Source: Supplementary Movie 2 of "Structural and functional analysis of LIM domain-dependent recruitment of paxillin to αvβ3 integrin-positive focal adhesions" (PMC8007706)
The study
The authors express normal or mutant β3 integrin in NIH-3T3 mouse fibroblasts that have very little β3 integrin of their own, and use live imaging and other methods to study how the adapter protein paxillin is recruited to and held in focal adhesions, the sites where integrins anchor the cell to the surface beneath it.

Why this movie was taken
It is one of a set comparing adhesions built with different β3 integrins. Here the integrin is β3-VE, whose cytoplasmic tail carries a motif from layilin that binds the adapter talin with high affinity. The cell co-expresses β3-VE integrin tagged with GFP (green) and paxillin tagged with mCherry (apparently shown in magenta; overlap of the two looks white). It is a single-panel confocal view of living cells on glass in serum-containing medium, one frame per minute, with the printed clock running from 0 to 10 min. Scale bar 10 µm.

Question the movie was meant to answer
How do adhesions containing this integrin behave over ten minutes, in position, shape and the two labels?

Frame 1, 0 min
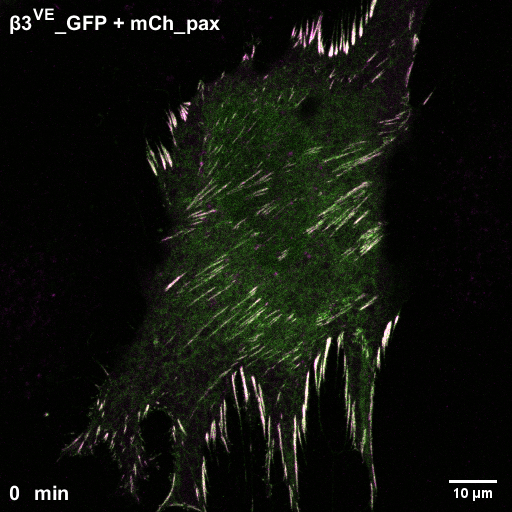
This fibroblast grips the protein-coated glass through β3 integrin, which pairs with an α subunit (probably αv) to bind matrix proteins such as vitronectin from serum. Inside the cell, talin binds the β3 tail, activates the integrin and links it to actin, so myosin pull loads the site. Paxillin joins as a scaffold for signalling and turnover. In normal fibroblasts, adhesions assemble near the edge, mature under tension, then slide or disassemble. The VE tail holds talin unusually tightly, so the movie asks whether such adhesions still remodel and keep their paxillin.

At the start the cell is well spread and already heavily anchored. Thick adhesions at its margins, especially along the concave edges and tapering extensions, carry strong β3-VE and paxillin together. They point along the likely direction of pull, which suggests load-bearing attachments to stress fibres, although actin is unlabelled. Under the cell body, long, thin, nearly parallel adhesions carry β3-VE with relatively less paxillin in many of them, so the two proteins need not be present in fixed proportion. The diffuse β3-VE between them is probably unclustered integrin in the membrane, plus some in internal compartments. Faint threads beyond the lower margin look like retraction fibres, hinting that this edge has been withdrawing; later frames must test that.

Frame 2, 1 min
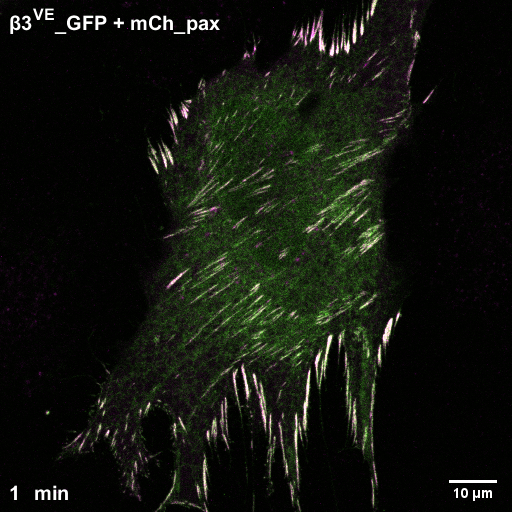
The β3-VE adhesions mostly hold their ground over this minute, but they are not frozen. Nearly every marginal and ventral plaque can be matched, with β3-VE and paxillin together, while the inner ends of the isolated left adhesion and of the right-central group reach roughly half a micrometre or more farther toward the cell centre. Growth along a stress fibre would do this, but one interval is short and actin is unlabelled. A common shift of about 0.4 µm, shared by a speck on the glass, is stage drift.

Stable structures need not have static contents: in other cells much of the paxillin exchanges with the cytosol, while about 40% stayed bound for over half an hour (PMC6639384). Tight talin binding could help maintain these anchors, but one minute without a comparison cannot show that. Small paxillin-channel puncta with little β3-VE change position among the adhesions and are probably mobile vesicles or lysosomes that have accumulated mCherry.

Between two neighbouring lower anchors, a faint thread becomes beaded, with the first sign of a bridge toward one anchor's tip.

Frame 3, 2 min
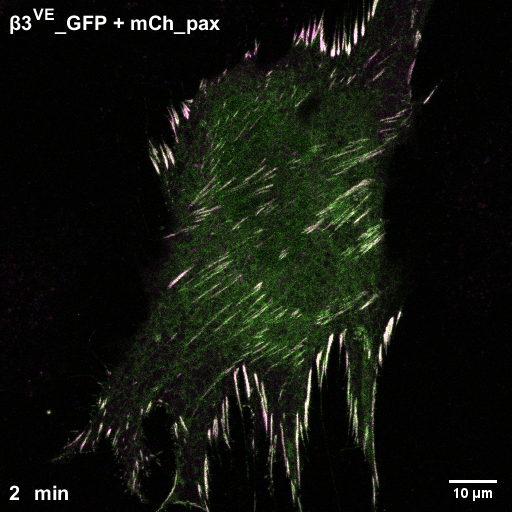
The β3-VE adhesions keep their identities but continue to remodel slowly. After allowing for drift, the inner ends of the isolated left adhesion and the right-central group advance about another half micrometre, and the upper marginal anchors begin to edge inward. Paxillin stays with them. This fits a persistent integrin–talin–actin linkage moving or growing along the direction of pull, although mature adhesions with normal integrin can also remain in place this long.

Between two neighbouring lower anchors, the beaded thread now has a curved upper part bridging toward the tip of one anchor. Both labels along the thread have strengthened, so it is probably a retraction fibre or slender process acquiring adhesion proteins, rather than merely a slack remnant. The lower-left extension pushes its faint tip about 1.5 µm farther out, without a large new adhesion there yet. A patch of β3-VE without matching paxillin becomes clearer within one lower extension, probably folded membrane or an integrin-carrying compartment. A paxillin-rich spot beside the left-central adhesions has gone while they remain, supporting mobile vesicles.

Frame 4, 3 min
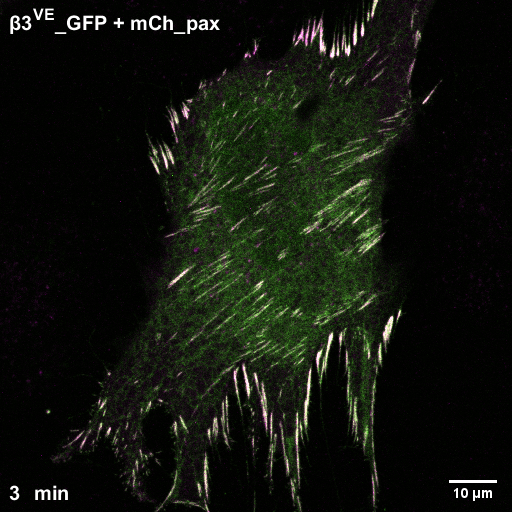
The β3-VE adhesions persist for a third minute while some creep inward. The upper marginal anchors move about 0.2 µm as whole plaques, and the isolated left adhesion extends at its inner end by about half a micrometre; most lower anchors stay where they were. Continued talin–actin coupling would explain why these sites keep paxillin while moving. The small isolated patch beneath the cell centre still carries both labels.

The arched bridge between two lower anchors remains visible, and the beaded thread below it has gained more β3-VE and paxillin. That weakens the idea of a passive, slack fibre and fits a process in which integrin is clustering. The lower-left tip broadens into a small fringe without reaching farther, probably a membrane ruffle. Next to it, the end of the second lower lobe also spreads from a narrow point into a wider fringe, so the cell is protruding on this side. A paxillin-rich spot is now prominent near the left-central adhesions while they stay in place, as expected if a vesicle moved into focus.

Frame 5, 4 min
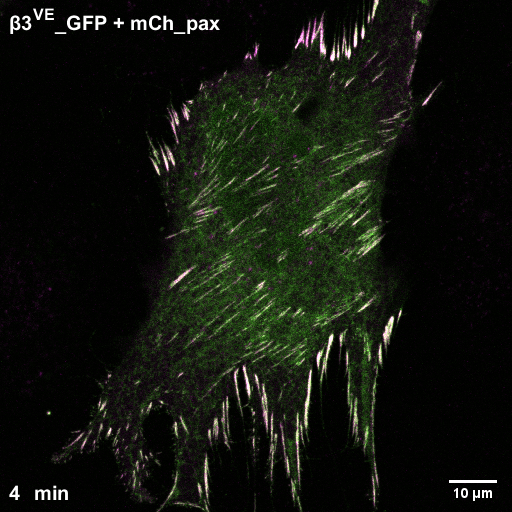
The β3-VE adhesions go on growing and sliding in selected places rather than holding rigidly. The lower branch of the right-central group extends almost 1 µm farther inward, and the upper marginal anchors shift about another 0.2–0.4 µm toward the cell interior. The lower anchors are nearly still. The small patch beneath the cell centre starts to lose both labels, an early sign of disassembly or of a slight change in focus.

One group at the upper margin stays richer in paxillin relative to β3-VE than its immediate neighbours. The plaques there may also contain endogenous integrins such as β1, which are unlabelled but can support paxillin recruitment; differences in adhesion age or tension are alternatives.

The paxillin-rich spot near the left-central adhesions has gone while another appears right of the central patch, consistent with vesicle traffic. Between the two lower anchors, the arch now lies closer to one anchor's tip and its link to the beaded thread is faint. The thread continues to brighten, so it is probably consolidating as the bridge separates. The second lower lobe spreads farther.

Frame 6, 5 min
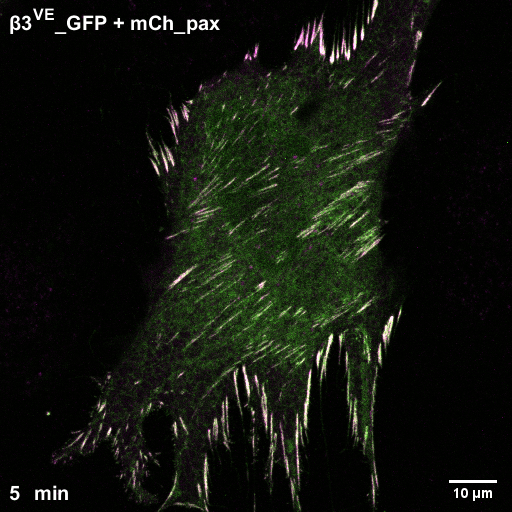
The β3-VE adhesions persist halfway through the sequence, but their slow inward remodelling is now clear. Since the start, the inner ends of the right-central group and the isolated left adhesion have extended by about 2.5–3 µm, while the upper marginal anchors have moved roughly 0.6–1.5 µm inward. The small central patch holds its place but loses paxillin faster than β3-VE, as might happen if a plaque loses tension before its integrin disperses; a focus change cannot be excluded. Thick marginal plaques retain strong paxillin.

Within the lower extensions, β3-VE patches with little matching paxillin persist, probably as membrane folds or integrin-carrying compartments. By contrast, a fine β3-VE streak between two right-hand anchors brightens in both labels, so it may be an adhesion beginning to build along the curved margin.

Between two lower anchors, the arch has parted from the beaded thread and survives as a short stub near one anchor's tip. The thread's free upper end is now a bright plaque-like segment. Paxillin-rich puncta have again shifted around the left-central group, as vesicles would.

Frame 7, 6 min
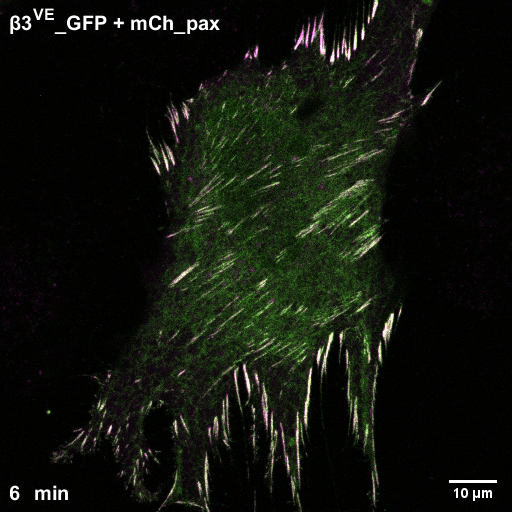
The β3-VE adhesions continue to separate into those that grow and those that weaken. The right-central group and isolated left adhesion extend another 0.3 µm or so inward, and the upper anchors slide by a similar amount. Several thin plaques under the left-central body are shorter or fainter, and the central patch dims further. Such selective turnover probably reflects differences in actin connection or load, although a small focus change could deepen the fading.

The fine streak between two right-hand anchors persists with both labels, strengthening the case for adhesion material there. A β3-VE patch also remains in a neighbouring lower extension, still without matching paxillin.

The outer tip of one lower anchor now curves into the stub left by the former bridge, while the separated thread has thickened at its upper end. The two structures are distinct, so the curve belongs to the anchor rather than to an attached retraction fibre. At the lower-left tip, a short streak with both labels brightens where a faint fringe stood, suggesting that this protrusion is starting to adhere. Paxillin-rich puncta have again changed position.

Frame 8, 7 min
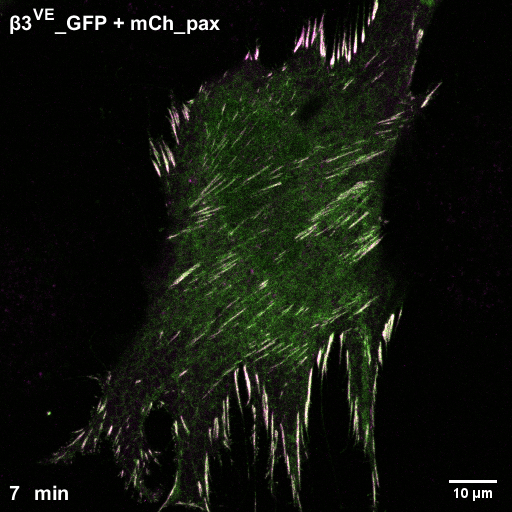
The cell pushes its lower-left extension outward while its established β3-VE adhesions remodel slowly behind it. The frayed, blunt tip sends out a faint, narrow process about 2.5 µm long. Where the previous front stood, a short streak holding both β3-VE and paxillin persists, probably a young adhesion that gives the next advance a foothold. A small protrusion also becomes clear ahead of the upper pair of left marginal anchors, without those anchors yielding.

Elsewhere the inward extension of the right-central and isolated left adhesions continues at about 0.3 µm in the minute, and the upper anchors keep sliding inward. Thin ventral plaques and the central patch remain weak, whereas short paxillin-containing adhesions beneath the lower-left body strengthen. Adhesions are therefore being gained near the advancing side while others are lost centrally, although one cell cannot show that these are linked.

The β3-VE patch in one lower extension dims. The paxillin-rich spot beside the lower adhesion is less distinct and that adhesion remains, again fitting a passing vesicle, while another punctum has barely moved.

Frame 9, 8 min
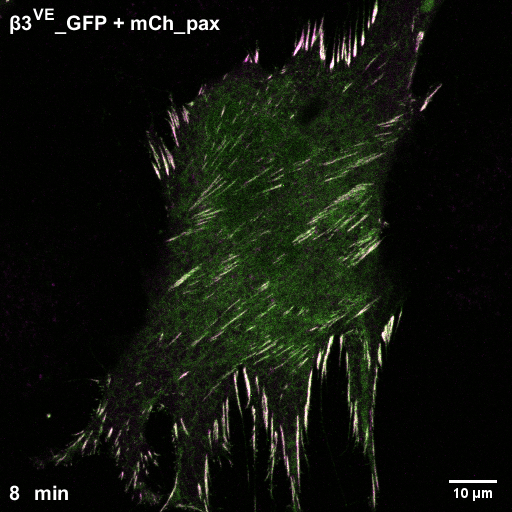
The lower-left extension advances again, carrying a fuzzy fringe about 1.5–2 µm beyond the thin process of a minute ago. The short β3-VE and paxillin streak behind it brightens, so the young adhesion outlasts the moving membrane and probably helps support this two-step protrusion. In the neighbouring lower lobe, several short adhesions also strengthen behind a spreading fringe, and membrane pushes farther beyond the left marginal anchors.

The older anchors still remodel in the opposite sense at the upper margin, where plaques continue their slow inward slide. The right-central group keeps extending at its inner ends. Thin ventral plaques are fewer than at the start, but the thick ones keep both labels, so this is selective loss rather than a general failure of adhesion.

A compact β3-VE-rich, paxillin-poor mass becomes prominent in the upper right arm, where only its edge was visible before. It is probably an internal compartment or thick membrane fold moving along the arm, not a plaque. The paxillin-rich punctum near the left-central adhesions is less distinct, again fitting a vesicle moving or leaving focus.

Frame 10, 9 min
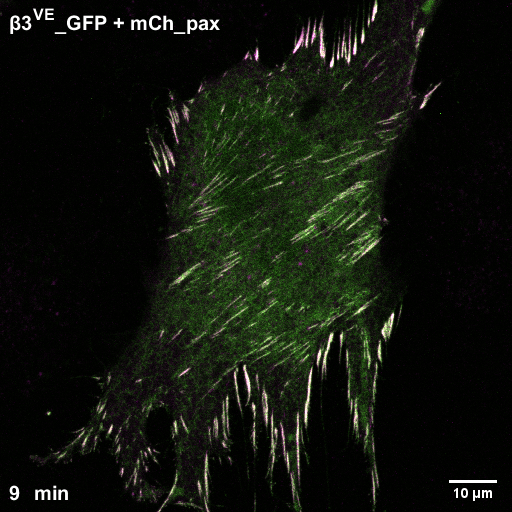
The protruding side of the cell consolidates: the lower-left process holds its reach, and the short β3-VE and paxillin streak behind it becomes distinctly brighter. This looks like a young adhesion maturing once the membrane pauses. In other fibroblasts, β3-integrin adhesions on filopodia likewise mature when the nearby lamellipodium cycles and pauses (PMC4167701). Short adhesions in the second lower lobe and beneath the lower-left body also strengthen, and beaded membrane extends farther beyond the left marginal anchors.

The large plaques change less. The upper anchors move inward only slightly, the right-central group extends a little more, and the lower anchors remain nearly in place.

Two paxillin-rich puncta now stand out in adhesion-free membrane near the central patch, where they were absent or faint a minute ago. They lack matching β3-VE and the elongated shape of loaded plaques, so vesicles arriving or coming into focus remain likelier than new adhesions. The β3-VE-rich patch in one lower extension also brightens again without matching paxillin, and the mass in the upper right arm becomes larger and brighter.

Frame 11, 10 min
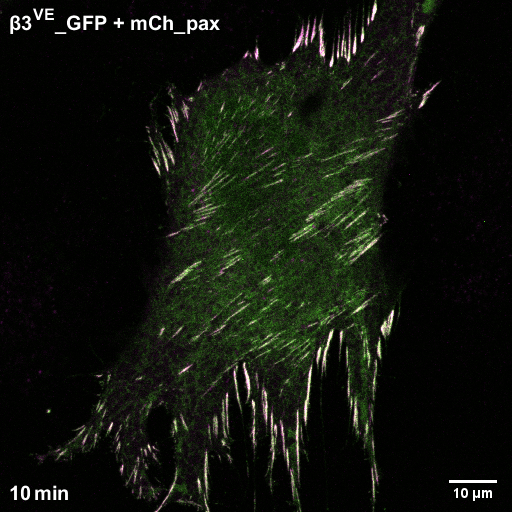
The β3-VE adhesions end the sequence as a persistent but remodelled set. Over ten minutes the upper marginal anchors have slid about 1.4–2.6 µm inward, the right-central group and isolated left adhesion have extended roughly 4 µm toward the interior, and many lower anchors have moved half a micrometre or less. Integrin–talin–actin coupling thus holds the plaques together without fixing them in place. Retained paxillin need not mean immobile paxillin, because exchange within a plaque is invisible here.

Over this last minute, short adhesions beneath the lower-left body brighten sharply in both labels, and beaded membrane spreads farther beyond the left anchors. The lower-left process thins but keeps most of its reach. The former beaded thread between two lower anchors is now an almost continuous strand rich in both proteins.

The paxillin-rich puncta near the central patch have largely faded without becoming plaques, supporting vesicles. Another sits against the end of a left-central adhesion. At the right margin, a small paxillin-containing loop has become more distinct, probably a curled ruffle or membrane fold. The β3-VE-rich patch in a lower extension remains visible.

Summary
Β3-VE integrin grips the matrix outside the fibroblast. Its tail holds talin, talin couples to actin, and paxillin joins the plaque. At 0 min the spread cell already has thick marginal anchors and many thin adhesions beneath its body, and most lower marginal anchors persist to 10 min, moving about half a micrometre or less.

After allowing for drift, the inner ends of the right-central group and of the isolated left adhesion advance about 4 µm toward the cell interior. The upper marginal anchors slide inward by 1.4–2.6 µm. Thin left-central adhesions lose about a third of their area, and the central patch fades. Meanwhile the lower-left side protrudes: its tip ends almost 6 µm farther out, with steps at 1–2 and 6–8 min, and the neighbouring lobe spreads throughout. Short adhesions containing both proteins strengthen behind these fronts and beneath the lower-left body. From 7 min, membrane also extends beyond the left anchors. A faint beaded thread between two lower anchors steadily fills with both proteins. Mobile paxillin-rich puncta are probably vesicles.

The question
The movie answers this partly. The adhesions as a group persist, but they are not locked: some slide, some lengthen inward, some thin ones disappear and several short ones form. Frames 0, 5, 8 and 10 min show this best. β3-VE and paxillin remain together in surviving plaques, with no general loss of either, although paxillin is relatively richer at the upper margin than in ventral plaques. The merged, partly saturated image limits measurement of either label, and it cannot reveal molecular exchange.

In the companion cells, measured the same way, typical net adhesion movement is about 0.05 µm/min with normal β3 and 0.06 with β3-VE/YA, against 0.04 here. These low medians hide the faster plaques, and one cell each cannot establish a difference. Neither the persistence nor the remodelling can therefore be assigned to tight talin binding.

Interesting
First, the left and right-central adhesions extend mainly at their inner ends, while the left one's outer end moves only 1–2 µm; the upper anchors instead move at both ends. Actin flow may drive growth along stress fibres in one place and sliding at a retracting margin in the other. In other cells, adhesion growth rate stayed constant when tension was cut by 75%, provided actin flow continued (PMC3726642), so flow may matter more than load. I am fairly sure of the movements, less of their cause. Drift-corrected kymographs with labelled actin, with graded myosin inhibition, would test it.

Second, thin ventral adhesions are lost while thick anchors survive and new ones form under the protruding lower-left side. The cell may be redistributing its grip toward that side. Overall brightness does not fall, so bleaching is an unlikely explanation, though a local focus change remains possible. I am moderately sure. Tracking in TIRF with traction force microscopy would test whether low-tension adhesions disappear first.

Third, the beaded thread gains about fivefold in β3-VE signal and more in paxillin over ten minutes, and a small paxillin-rich pair at the upper margin also gains β3-VE without losing paxillin. β3-VE may be joining existing contacts, including ones first held by endogenous integrins. I am sure of the thread's filling, unsure of the source. Separate-channel ratios, photoactivated β3-VE and β1 staining or knockdown would help distinguish these.

